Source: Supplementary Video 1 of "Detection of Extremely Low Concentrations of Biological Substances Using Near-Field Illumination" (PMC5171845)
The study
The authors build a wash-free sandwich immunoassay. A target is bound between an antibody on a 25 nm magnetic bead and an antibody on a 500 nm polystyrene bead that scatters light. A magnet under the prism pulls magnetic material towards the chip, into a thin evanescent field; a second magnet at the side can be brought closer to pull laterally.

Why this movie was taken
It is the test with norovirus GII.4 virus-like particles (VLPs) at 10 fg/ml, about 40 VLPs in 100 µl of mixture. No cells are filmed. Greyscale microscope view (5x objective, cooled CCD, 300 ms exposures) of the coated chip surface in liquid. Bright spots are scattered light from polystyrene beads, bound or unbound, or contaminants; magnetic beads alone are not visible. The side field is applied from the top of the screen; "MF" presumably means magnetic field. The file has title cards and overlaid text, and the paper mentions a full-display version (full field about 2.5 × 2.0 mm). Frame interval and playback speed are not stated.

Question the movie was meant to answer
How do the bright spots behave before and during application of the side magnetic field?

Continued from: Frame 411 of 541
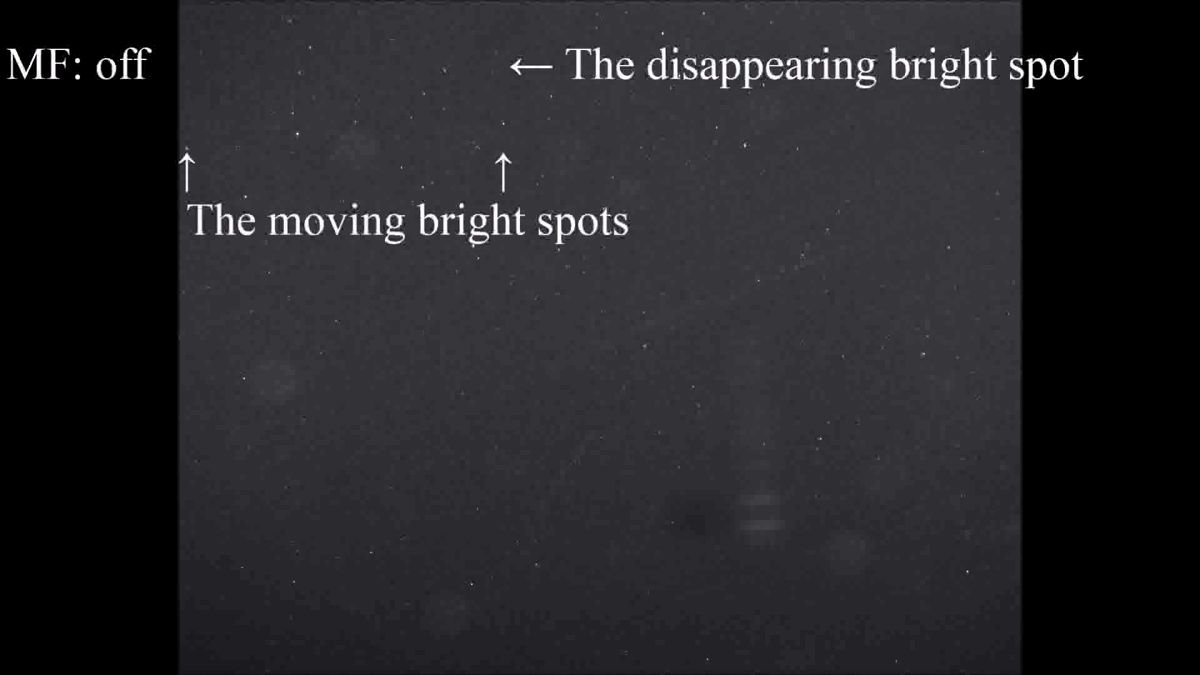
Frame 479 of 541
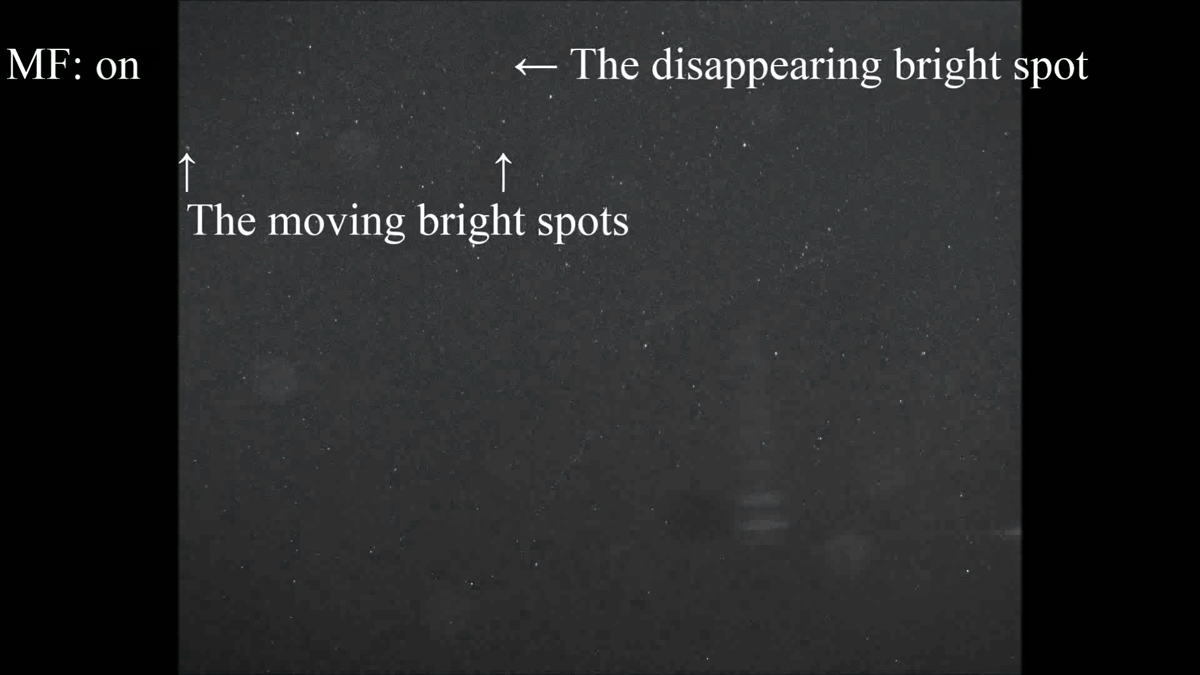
The central marked particle waits while the side field is labelled off, then begins to advance toward the side magnet as the label turns on. It dims to about half its brightness shortly before the switch, but it can still be followed: it is about 7 µm along in the first moments labelled on, far more than its wander before. A drag-limited particle should start moving almost at once, as seen here. This is the same start seen in the enlarged replay, so it is not independent evidence.

Most other particles keep their places, as expected for beads stuck to the chip or for fixed contaminants. They shift together by only about 1 µm toward the magnet at the switch, too little to explain the central particle's step. The left marked particle has moved no more than about a micrometre relative to them, which is within its jitter, so its magnetic linkage is still untested.

In the half away from the magnet, a few small spots come and go, probably as beads enter or leave the evanescent field. The finest specks are indistinguishable from video grain and should not count as arrivals. At the "disappearing" arrow a very faint spot shows just before the switch and is absent once the label reads on; at this scale it is too dim to judge alone.

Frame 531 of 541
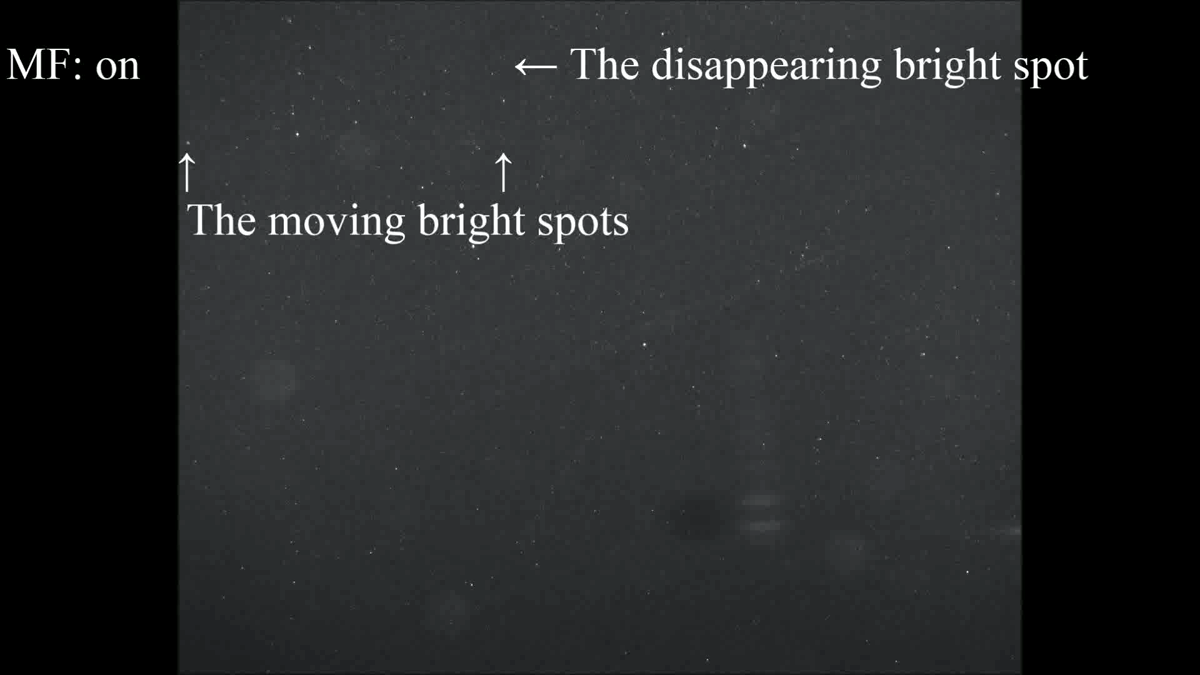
Both marked particles now advance toward the side magnet in the wide view, as expected for polystyrene coupled to magnetic material. With the field labelled on throughout, the central one moves stepwise away from its arrow by a further 60 µm or so on the stated 2.5 mm scale, while bright particles nearby and across the chip stay within a few micrometres. That rules out general flow or chip drift.

The left marked particle moves the same way by about 17 µm, steadily and well beyond its earlier jitter, while its own neighbours stay put. It lies outside the enlarged crop, so it is a second, separate case of likely magnetic linkage. It travels about four times more slowly than the central one, which could reflect fewer magnetic beads, more surface drag or partial tethering. Both slow at the end, when all the fixed particles shift together by about 2 µm away from the magnet. A shared slowing fits a weakening pull better than two separate adhesions, although the label still reads on.

Elsewhere, one particle in the right half flickers in place and finally fades, and the bead nearer the magnet-side edge does the same, probably by leaving the strongest part of the evanescent field. No bead returns at the "disappearing" arrow, and VLP bridging remains unproven without a VLP-free control.

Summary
The system is a norovirus VLP sandwich: one capsid can bridge antibody-coated magnetic and polystyrene beads. A magnet below draws magnetic material into the evanescent field, where the polystyrene scatters light. A side magnet then tests for magnetic linkage. No elapsed times are given, and the three clips show the same run: the first covers the last moment before the field and the field-on part, and the other two add the baseline with field labels.

In the enlarged clips (frames 91–157 and 219–349), the central particle wanders within about 3 µm with the field off. It sets off as the label turns on (284–287), advances nearly straight by about 4 µm per picture, and stops after about 70 µm (by 338). The full view (411–541) holds dozens of scatterers, most of them stationary. There the central particle repeats its run and a second particle close to the left edge moves about 17 µm the same way. Several other particles flicker or fade in place throughout, probably by changing height or orientation.

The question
Before the field, most bright spots are still; some, including the central one, flicker and wobble by about half a micrometre between pictures without net travel. With the field on, two particles advance toward the side magnet, about 70 µm and 17 µm, while the rest do not follow. Joint shifts of only 1–2 µm at the start and end do not explain their paths. The "disappearing" bead blinks on and off shortly before the switch (272–283) and is gone from the first picture labelled on (284; the same moment is 91–92 in the first clip), and it does not return. Its loss coincides with the field, but because it had also blinked out with the field off, its link to the field is weaker than that of the two movers. Magnetic linkage is likely for both movers; VLP bridging is not shown without a VLP-free control.

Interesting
1. Some particles brighten, dim and wobble about fixed points, with the field off or on, while neighbours lie almost perfectly still. They could be loosely tethered, with antibody or coating contacts letting them rock or change height. I am confident of the wobble and flicker but unsure of the cause. Faster imaging at two evanescent depths, with and without surface blocking, could separate height change from rotation.

2. Both movers slow and stop at about the same time, just as the whole view shifts back by about 2 µm, although the label still reads on. The pull probably ended, perhaps because the magnet was moved, but the central particle then jitters less than before the field, so adhesion to the chip may also play a part; confidence is moderate for the first and low for the second. Recording the magnet's position and reversing the field would test this.

3. The central particle travels about four times faster than the left one. It may carry more magnetic beads, possibly cross-linked through the capsid's repeated epitopes, or the left one may drag on the surface; confidence is low. Electron microscopy of recovered movers, VLP-free controls and competition with soluble antibody would test bead load and VLP dependence.

